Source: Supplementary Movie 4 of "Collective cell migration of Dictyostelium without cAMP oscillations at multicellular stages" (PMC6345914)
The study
The authors use live imaging of fluorescent reporters to follow cAMP signalling and cell movement in the social amoeba Dictyostelium discoideum. When starved, these single cells start a developmental programme that makes them multicellular. Extracellular cAMP is a diffusible signal between cells; cells that sense it can make and secrete more.

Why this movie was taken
It is a long recording of one field during development on agar. The cells appear to be the wild-type strain (Ax2); the caption mentions no mutation or drug. They express Flamindo2 (green) in the cytosol, a cAMP sensor that becomes dimmer when cAMP rises and brighter when it falls. Single panel; each frame is a maximum projection of a confocal Z-stack, taken every 30 s. The printed clock (h:min:s) runs from 00:00:00 to 07:30:00; zero is the start of filming, roughly 3 to 3.5 h after starvation (the paper's texts differ slightly). Scale bar 100 µm.

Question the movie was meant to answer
How does the cytosolic cAMP signal behave in time and space as the starved cells develop?

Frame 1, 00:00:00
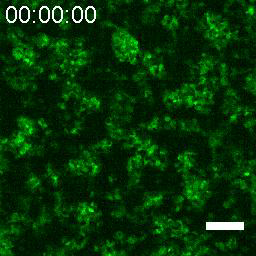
These starved Dictyostelium amoebae are still a dispersed population of single cells and loose clusters, early in the programme that will make them multicellular. In this species, starvation switches on the parts of a relay: cAMP outside the cell binds the receptor cAR1, the adenylyl cyclase ACA makes more cAMP, and the cell secretes it to its neighbours. Receptor adaptation ends each response, and secreted phosphodiesterase clears the signal, so the cells can fire again. In other work this relay produces waves every several minutes, and cells crawl toward the source of each wave. Flamindo2 reports only the cytosolic side, dimming as cAMP rises, so a wave should cross the field as a moving dark band. The recording will test when such waves appear and what becomes of them as the cells gather.

Here the cells lie in irregular patches separated by sparsely occupied agar, with one more compact clump, roughly 100 µm long, and no aligned streams or mound. Flamindo2 differs from patch to patch without forming a clear band or spiral, so I see no sign of organised signalling yet. One frame cannot settle that: bright patches may hold low cAMP, more sensor, or simply cells piled up in the projection.

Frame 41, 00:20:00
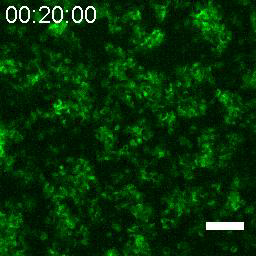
The amoebae are moving and regrouping, but they are not yet gathering toward any shared centre. The compact clump loosened within the first few minutes, stretched out by about 14 to 16 minutes, and now seems to have split into a small dense group and a looser patch beside it. The broad cluster nearby spread out and partly regrouped, while other patches formed elsewhere. The early clumps are therefore short-lived associations, not the beginnings of a mound. Probably the cells are crawling without a persistent directional cue, and their developmental adhesion is still too weak to hold a group together.

Flamindo2 brightness shifts along with these changing patches, and no dark band travels between them, so I see no evidence of a coordinated cAMP relay. Mature waves in other work travel a few hundred µm per minute and would cross this field in two or three minutes, so a brief one could be missed. Small, unsynchronised cAMP pulses would also be hard to tell from cells moving in and out of piles.

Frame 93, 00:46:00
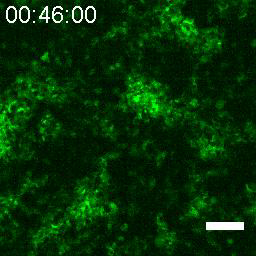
The amoebae are now gathering into fewer, larger groups, and faint cAMP waves have begun to cross part of the population. Until about 28 minutes the patches kept reshuffling. From 33 to 42 minutes cells lined up in short, branching strands, and a chain briefly linked the central group to cells further left. By 46 minutes the chain had broken up and the central cells had drawn together into a dense cluster a little over 100 µm across. Other groups stand at the left edge, below and above, with the agar between them emptier.

Across the left half of the field, Flamindo2 dims in broad zones that start at the left-edge group and move toward the centre about every seven to eight minutes, at roughly 25 to 40 µm per minute; the whole field dips near 27, 35 and 44 minutes. This is faster than a typical crawl of about 10 µm per minute, so passing cells are a poor explanation. The left-edge group is probably an early signalling centre, and local chemotaxis with rising adhesion probably drives the gathering. The waves are weak, and the brightness of the denser clusters still partly reflects stacked cells.

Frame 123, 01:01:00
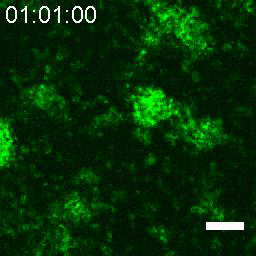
Some of the amoebae are now holding together long enough to act as aggregation centres, and the central one appears to carry its own cAMP rhythm. The central cluster has persisted for the full 15 minutes, becoming denser and rounder with a sharper edge at about the same 110 µm width. Inside it, dim, high-cAMP and bright, recovered sectors of Flamindo2 do not merely flicker: they circle counterclockwise in this view, about once every four and a half minutes. This suggests a rotating wave, in which each sector excites the next as it recovers. The contrast is modest and cells are still restacking, so I call it probable.

A looser group to its right gathered from about 51 minutes, moved closer, and by 01:01 was joined to it by a bridge of cells; it dims about every five minutes. Broad dim zones still enter from the left edge, near 51 minutes and again from about 01:00. The lower-left group, broad at 58 minutes, breaks into dim patches at 01:01 as the second zone passes, so raised cAMP probably contributes to that dimming as well as dispersal. The left-edge group also tightened, and the agar between groups emptied further. Probably larger groups attract and retain cells better, through stronger local signals and rising adhesion.

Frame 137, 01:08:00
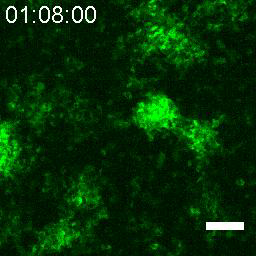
The central aggregate is keeping its cells together while its cAMP wave probably keeps circling inside it. It stays about 110 µm wide. The dim, high-cAMP sector of Flamindo2 moves round the core about every four minutes, which explains why the core looks compact and bright at 01:04 and looser at 01:07; restacking alone would not give a rotation that keeps the same sense.

Its connections to neighbouring groups look changeable partly for the same reason. The right-hand group dims at about 01:05 and brightens again by 01:07, so the bridge that fades at 01:04 to 01:05 and returns by 01:06 has probably been darkened by a cAMP rise as well as thinned by moving cells. At 01:08 the strand persists, narrower, and no committed inward stream is visible.

The upper group compacts, then spreads, and its near edge ends roughly 40 µm closer to the centre, a plausible crawling distance for seven minutes. The upper-left patch thins out, whereas the left-edge group extends farther into the field. The lower-left cells are dimmest at 01:02 and bright again by 01:04 to 01:06 as two loose clusters, so part of their apparent disappearance was a brief cAMP pulse, with some regrouping.

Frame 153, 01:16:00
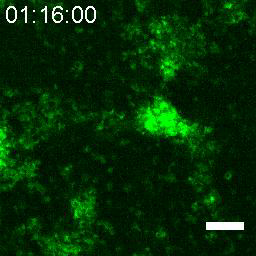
The central aggregate is now gaining cells from its right-hand neighbour while cAMP waves pass through both. The right group looks faint and diffuse at 01:10, tight against the aggregate at 01:12 and looser at 01:14. By 01:16 some of it has joined the aggregate as a dense, tapering shoulder, while the rest is sparse. The upper group also narrows toward the centre at 01:12, spreads, then leaves a small dense knot about 45 µm away, still separate. Capture is therefore incomplete and comes in steps.

The core alternates between dimmer phases, around 01:10 to 01:11 and 01:15, and brighter ones at 01:12 to 01:13 and 01:16, a rhythm of about four minutes. The dark sector keeps moving round the core rather than dimming it all at once, so this is probably still a rotating cAMP wave. The right group's own dimming every five minutes or so, near 01:10 and 01:15, probably makes it look looser than it is. Cells elsewhere in this species move inward in bouts as each wave passes, which would fit the stepwise capture.

Elsewhere the lower-left cells spread and regroup. The left-edge group loosens abruptly between 01:12 and 01:14 and stays dimmer, more like dispersing cells than one brief pulse.

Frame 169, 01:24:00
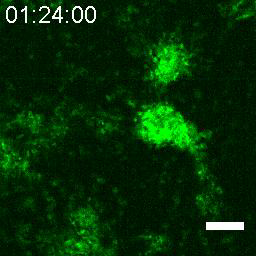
The central aggregate is growing around its circling cAMP wave, and that signal now appears to reach the upper group. Flamindo2 in the core is lowest near 01:18 and 01:22 and brighter near 01:20, with the dim sector still moving round the core about every four minutes. Rising cAMP dims the sensor and, as known in this species, makes cells briefly round up before moving inward again; restacking may add to the brightness change.

The upper cells compact by 01:18, dim and loosen around 01:21 to 01:22, then form a round group about 100 µm wide with radially pointing edge cells. They could be a second centre, but each wave reaches the side facing the aggregate first and crosses the group outward at roughly 40 µm per minute, so they are more likely answering the central signal. Their slower repeat, about five minutes, and their different phase show that the coupling is still loose.

The right-hand shoulder has merged into the central aggregate, now about 160 µm long. Trailing cells form a thin chain at 01:20, break apart at 01:22 and reconnect by 01:24, probably an incipient stream.

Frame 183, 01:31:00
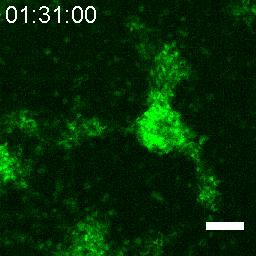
The two main centres are joining, and cAMP waves now run from the central aggregate into the upper group. Its cells send a thin strand toward the central aggregate at 01:25, which thickens by 01:26 and persists as a broad neck at 01:31. Net flow is probably inward, because the upper group loosens, although single cells cannot be followed. The central cells have absorbed much of the right-hand shoulder and rounded up to about 115 µm; their trailing stream thins at 01:30 but survives.

The average core signal dips unevenly, near 01:28 and less clearly around 01:23, as it can when a dark sector circles inside the core. Outside it the order is plain: Flamindo2 in the neck falls at 01:30 to 01:31 and in the upper group at 01:31 to 01:32, so high cAMP travels outward at about 35 to 40 µm per minute. Restacked cells are a poor explanation, because the dark zone moves away from the core several times faster than cells crawl and against their probable flow.

Cells to the left gather into a separate chain, along which dim zones also move away from the aggregate, at about 30 µm per minute. The central signal therefore now leads on that side too.

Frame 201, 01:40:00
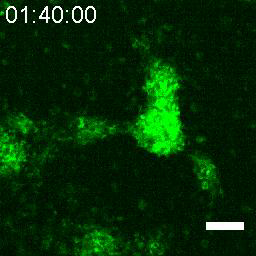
The aggregate relays cAMP outward while its cells move inward, now as a regular train of waves. Flamindo2 brightens at the top of the core at 01:31, then in the neck at 01:32 while the upper core darkens. By 01:34 the upper group is bright and the neck dark. The arrangement largely repeats: neck bright at 01:36, upper group at 01:37, neck again at 01:38. Dark, high-cAMP zones therefore travel outward every three and a half to four and a half minutes, at about 35 µm per minute and roughly 120 to 160 µm apart. Restacked cells are a poorer explanation, because the pattern shifts faster than cells crawl.

The source appears to be the wave circling counterclockwise within the lower core: each turn would shed one arm that sweeps up the neck, much as rotating spirals do elsewhere in this species. The speed is far below the few hundred µm per minute I first expected.

Meanwhile the upper group's far edge draws in about 45 µm, and its neck fills out until both groups form one elongated body. The right-hand trailing cells detach by about 01:37 yet keep moving closer, while the left-hand chain keeps a faint bridge.

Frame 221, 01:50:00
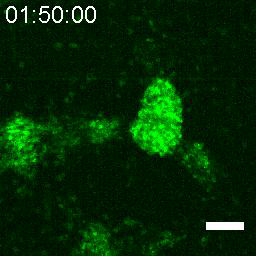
The aggregate is running a regular cAMP relay, with dark, high-cAMP zones sweeping from the core to the upper end about every four minutes. Flamindo2 is bright in the core at 01:40, 01:44 and 01:48, when the upper end is dimmer or dark, and bright in the upper end at 01:42, 01:46 and 01:50. The bright, recovered zone fills the core at 01:44, reaches the upper shoulder at 01:45 and the tip at 01:46, behind the retreating dark zone, at roughly 40 to 55 µm per minute. The source is probably still the rotating wave in the lower core.

Probably each wave renews the inward crawl, because the upper end retracts about 50 µm, turning the two-lobed body into a compact egg about 200 µm long. The right-hand stream reconnects by 01:44 and ends almost against the core.

The left-hand chain bridges at 01:45 to 01:46, then detaches slightly, but signalling does not stop at the gap. Dim zones run outward along the chain at about 40 µm per minute and on into the left-edge group, which now dims about every four minutes, its earlier eight-minute rhythm lost. That group tightens, so it is probably being entrained as a tributary.

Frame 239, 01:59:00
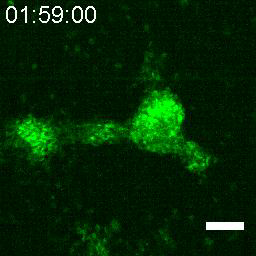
The aggregate is becoming a rounder mound fed by streams, and the cAMP waves inside it are being reorganised. Flamindo2 is brightest in the middle and upper part at 01:52, then near the base at 01:53 to 01:54 as the upper part darkens. The upper part is bright again at 01:56, the lower right side at 01:58, and the upper part once more at 01:59, over a dim, high-cAMP base. The rhythm remains about four minutes, but the clean circling and core-to-tip sweep are harder to trace here. Probably the rotating source shifts as the elongated body contracts and its cells are rearranged.

The left-edge group is now clearly a tributary: it moves roughly 40 µm inward and joins the mound through a continuous stream by 01:58. Waves still run outward along this path, at about 45 µm per minute, so cells there probably move toward the mound against the direction of the signal, as chemotactic relay requires. The right-hand stream shortens and fuses with the base, while the body contracts to about 165 µm long.

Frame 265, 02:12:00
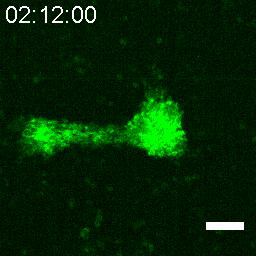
The mound is absorbing its nearest streams while a cAMP wave rotates inside it. The bright, recovered zone of Flamindo2 sits in the lower core at 02:08, curves through the right side and upper part at 02:09, reaches the upper and left rim at 02:10, passes faintly through the lower left at 02:11 and is back in the lower right by 02:12. A spiral arm turning counterclockwise in this view about every three and a half minutes explains this order, and also why the interior is dim while the rim is bright at 02:10; a core simply firing outward would not visit the sides in turn. Rotating waves are well known in mounds of this species.

The arms continue outward along the left-hand stream at about 55 µm per minute, so mound and tributary share one relay. The left group dims at 02:01 and recovers by 02:06, with further cycles following. Its cells spread inward into a continuous, tapering stream, and its rear edge advances only about 20 µm. The right-hand stream pulls in and fuses with the base between 02:04 and 02:12, and the upper strand shortens. The loose cells below have thinned to a scattered few.

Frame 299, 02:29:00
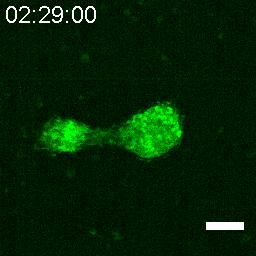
The mound and its left-hand group are driven by one relay, with a rotating wave in the mound sending cAMP outward along the neck. In the mound the bright zone of Flamindo2 lies low at 02:15, on the far side at 02:16, at the top by 02:17, toward the neck at 02:18 and low again at 02:19, then repeats through about 02:24. This counterclockwise turn takes three to four minutes. The left group dims about every three minutes, near 02:17, 02:20, 02:23, 02:26 and 02:29, and is often bright when the mound is dim; the delay is the travel time along the neck. Cells cannot restack across a whole group that fast. At 02:24 and 02:29 the left group is brightest on its mound-facing side, as expected if it recovers first there behind an outward wave.

The connecting stream empties between 02:15 and 02:18, when a cluster at its inner end merges into the mound. The left group advances its rear edge about 50 µm and rounds into a compact clump, still tethered by a thin, dim neck. Rising adhesion probably lets it move as a unit. The mound absorbs its upper strand and becomes smoother-edged, with a shoulder toward the neck.

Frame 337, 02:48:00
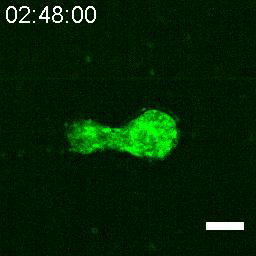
The left-hand group is being drawn into the mound as a cohesive unit. Its rear edge advances about 70 µm in 19 minutes, roughly 3.5 µm per minute and fairly steadily, without visibly leaving cells behind. The neck stays thin until about 02:38, then shortens and fills with cells, so by 02:48 the two groups form one dumbbell-shaped body. Probably cells keep crawling toward the mound while cell adhesion carries the whole tributary along. The mound itself becomes rounder and smoother-edged, narrowing slightly, as expected if its cells pack more tightly or pile higher.

Flamindo2 in the left group keeps dimming every two to five minutes, for example near 02:31, 02:34, 02:38, 02:43 and 02:47, and dim zones still run from the mound side outward, now at about 80 µm per minute. The relay therefore continues through the merger, although the two groups alternate only loosely and both are bright at 02:45. Inside the mound the single rotating arm of the previous interval is no longer clear: bright and dim zones shift in a more complex pattern. The merging cells may be disturbing the rotating source, or several arms may be forming.

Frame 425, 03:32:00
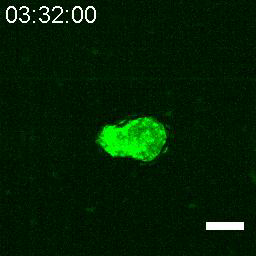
The mound is absorbing its last large tributary, turning the dumbbell into a single pear-shaped body with a rotating cAMP wave inside. The neck fills until the two lobes are marked only by a shallow waist, and total length falls from about 295 to 185 µm. The tributary's rear edge keeps advancing, roughly 80 µm, but slows from about 3 to 1 µm per minute, perhaps because its cells are now packing into an occupied mass. From about 03:02 the mound's far edge also draws back by nearly 30 µm, so both ends contract. Cells probably pile upward as adhesion rounds up the mass, though a projection cannot show height.

Around 02:50 to 03:00 Flamindo2 forms several nested, curved bands, as a spiral with more than one arm would. From about 03:05 the pattern simplifies to one bright and one dim sector circling counterclockwise in this view, about once every two and a half minutes, centred in the mound side of the waist. As it turns, mound and left lobe brighten largely in opposition, for example the mound at 03:18 and the lobe at 03:24 and 03:32. Stacked cells cannot exchange places that fast. Thin arcs along the mound's far edge may be peripheral cells, or light refracted there.

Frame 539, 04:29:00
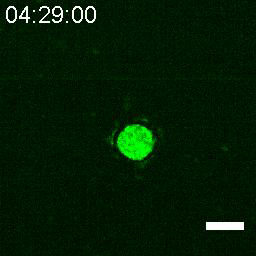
The cells are completing the tight mound: the dumbbell of earlier frames has become a single, nearly circular body about 95 to 100 µm across, and its cAMP signal has changed from rotation to a shared pulse. The tributary stays a distinct lobe at 03:51, with notches on both flanks, then blends into an egg shape by 04:00 and an ellipse by 04:10. Length falls at slightly over 1 µm per minute until then, and at about 2 µm per minute afterwards. The footprint drops by more than half with few cells visibly leaving, so cells are probably piling upward and packing tighter as adhesion rounds up the mass.

Flamindo2 still shows bright and dim sectors turning counterclockwise until about 04:00, with each turn lengthening from about three to three and a half minutes. As the body shrinks, its two sides at first alternate; from about 04:15 nearly all of it dims and recovers together, near 04:17, 04:22 and 04:27. The even look late in this interval is therefore synchrony, not loss of signalling. Perhaps the mass has become too small and compact to hold a rotating wave.

The tangential arcs now surround the mound, staying outside its shrinking edge and fading by 04:29; they could be lagging or circling cells, or refraction at its wet margin.

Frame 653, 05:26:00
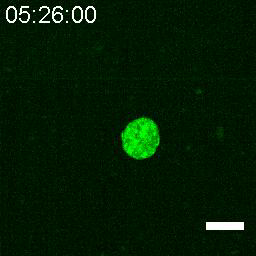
The cells now hold together as a persistent tight mound in which cAMP rises and falls almost in unison. Flamindo2 dims across the whole mound about every five to six minutes throughout this interval, near 04:32, 04:38, 04:44, 04:50, 04:55, 05:00, 05:07, 05:12, 05:17 and 05:22, commonly by about a tenth of its brightness. The different parts keep nearly the same phase, so any wave crosses the 100 µm body too fast to follow. Changes in height or focus are a poor explanation, because the pulses are regular and continue the earlier rhythm at a slower pace. In other work, calcium oscillations that follow the relay also slow from about 3 minutes in early mounds to 4.6 in late ones (PMC9300675).

The cells have stopped drawing inward. The footprint is narrowest around 04:29 to 04:38, expands by roughly a fifth by 04:58, then levels off near 105 by 118 µm. With no visible streams left to add cells, the mound is probably settling or rearranging its stack rather than recruiting. It becomes angular at 05:07, rounds again by 05:26 and shifts nearly 20 µm overall. Collective crawling or leaning could explain this, but I see no distinct tip. The surrounding arcs vanish by about 04:48; cells may have joined the mound, or the optical margin changed.

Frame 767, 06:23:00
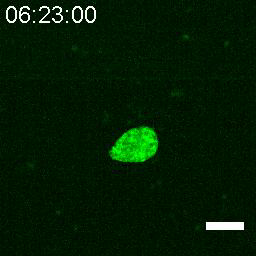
The mound stops pulsing, then breaks its symmetry and pushes out what is probably a tip, the structure that in this species organises the later slug. Flamindo2 still dims across the whole body near 05:27 and 05:33, weakly near 05:42, and then no rhythm remains: what is left is fine cell-scale mottling, with changes of 1 to 2% where the earlier pulses were about ten. Oscillation was therefore lost within about ten minutes. In other work, calcium oscillations driven by the same relay also vanish as the late mound begins to elongate (PMC9300675). Either the cells no longer fire together, or any waves left are very weak.

The body stays nearly round, about 95 to 110 µm across, until 05:45, lengthens slightly by 05:54, forms a blunt corner at 06:04, and tapers into a pear about 135 µm long with a small nipple-like end by 06:23. From 05:54 that end advances about 1 to 1.5 µm per minute, while the opposite side draws in only about 10 µm, so this is mainly elongation, not yet committed migration. In other work prestalk cells sort into the tip and lead it; this sensor cannot identify them. The mound may also be falling onto the agar, turning hidden height into visible length.

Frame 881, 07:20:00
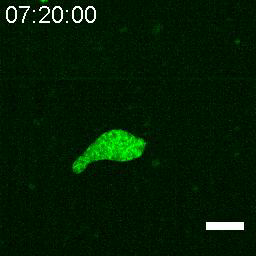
The mound is transforming into a slug-like finger, and its persistent knob supports the tip I proposed at 06:23. The tip advances about 1 µm per minute until 06:42, stands out as a roughly 30 µm knob behind a notch by 06:52, then moves at about 3 µm per minute until 07:10. Cells behind it form a tapering neck, and the body reaches about 200 µm. By 07:20 the tip has swung sideways about 45 µm and the neck has bent, as an exploring or partly lifted tip would.

The rear draws in about 30 µm, mostly by 07:10, and narrows. Cells are therefore shifting forward, but the tip outruns the rear, so steady slug migration is not established. Probably tip cells guide the followers while adhesion keeps the mass together.

Flamindo2 stays finely mottled, and no part of the finger shows a minutes-scale rhythm; any oscillation is below about 2%, against about 10% in the tight mound. The neck dims as it narrows, so thinness is the simplest cause, though raised cAMP is possible. In this movie the tip therefore grows without detectable cAMP waves. Another group, using a FRET sensor, did record waves every four to five minutes in young slugs (PMC6478855), so very weak signalling cannot be excluded.

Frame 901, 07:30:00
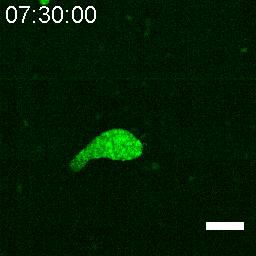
The finger is now shifting slowly as a whole while its tip sways, consistent with early slug behaviour but not yet steady migration. The tip first swings back about 12 µm, then from about 07:25 moves some 20 µm the other way, at up to 4 µm per minute. The rear draws in less than 10 µm, rounding off its pointed corner, and the body stays about 190 to 200 µm long. Cells also fill the notch behind the knob, making one smooth taper.

Flamindo2 fades in the tip from about 07:18, loses a third or more of its brightness by 07:23 and stays dim, while the body barely changes. This single lasting change is not an oscillation. Sustained higher cAMP is possible, but so are a thin or lifted tip and less sensor in its cells. The body keeps its fine mottling with no travelling dark band and no rhythm, as at every stage since elongation began, so broad waves like those of the mound have stopped or become too weak to see. Cells that gathered with cAMP waves now move together without detectable ones, perhaps guided by contacts or steadier cues.

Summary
Starved Dictyostelium cells relay cAMP: a cell that senses it makes and secretes more, then adapts and recovers. Flamindo2 dims during each cytosolic rise. At first the amoebae formed short-lived patches without detectable coordination. From about 00:22, faint dim zones crossed the left half of the field every seven to eight minutes, and from about 00:46 a wave probably circled inside the central cluster every four minutes or so. From about 01:15 waves ran outward from it into the upper group and the left-hand chain at about 30 to 55 µm per minute, while cells and whole groups moved inward. Streams fed a mound by 01:59, where a rotating wave was plain from about 02:00 to 02:28 and again, at first faster, from about 03:05 to 04:00. The last tributary merged and the body rounded up by 04:29. From about 04:15 the whole mound pulsed almost in unison every five to six minutes. The pulses ended between 05:33 and 05:42. The mound then broke symmetry from about 05:54, extended a tip by 06:23 and became a slug-like finger by 07:20, without a detectable wave. Contacts or steadier cues might guide these later movements.

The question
The movie answers well for timing and pattern. Cytosolic cAMP passes from no organised rhythm, to slow weak waves, to rotating and outward waves with a period shortening from about eight minutes to two and a half to four, then to whole-mound pulses every five to six minutes, and finally to no rhythm. The loss comes at 05:33 to 05:42, just before the tip appears. Afterwards any regular oscillation is below about 2% of the signal, against about 10% before. A shorter period in early mounds, lengthening before oscillations disappear at slug formation, was also seen with calcium sensors (PMC9300675). Another group recorded cAMP waves in slugs with a FRET sensor (PMC6478855), so weak signalling may persist. Absolute cAMP levels remain unknown, because stacking, bright-end clipping and sensor amount also alter brightness. The pattern between 02:29 and 03:05 is complex, and whether waves cause the movement is not tested here.

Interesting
First, the waves in streams moved at only about 30 to 55 µm per minute before 02:20, far below the hundreds I expected. Dense packing or strong cAMP breakdown might slow the relay. I am fairly sure of the speed, unsure of the cause; repeating the measurement with phosphodiesterase inhibition would test it.

Second, the signal changed from a rotating wave to a synchronous pulse as the mound shrank to about 100 µm (04:00 to 04:15). The mass may have become too small to hold a spiral, or cells may have become more strongly coupled. Confidence in the switch is high, in the cause low; comparing mounds of different sizes would separate these ideas.

Third, oscillation stopped some ten to twenty minutes before elongation became visible. Losing the shared pulse might release cells to follow a tip, or both might follow from cell differentiation. One mound cannot show cause; imposing cAMP pulses during tip formation, with a prestalk marker, would test it. The tip's later dimming (07:18 to 07:23) needs a cAMP-insensitive reference protein before it can be read as higher cAMP.

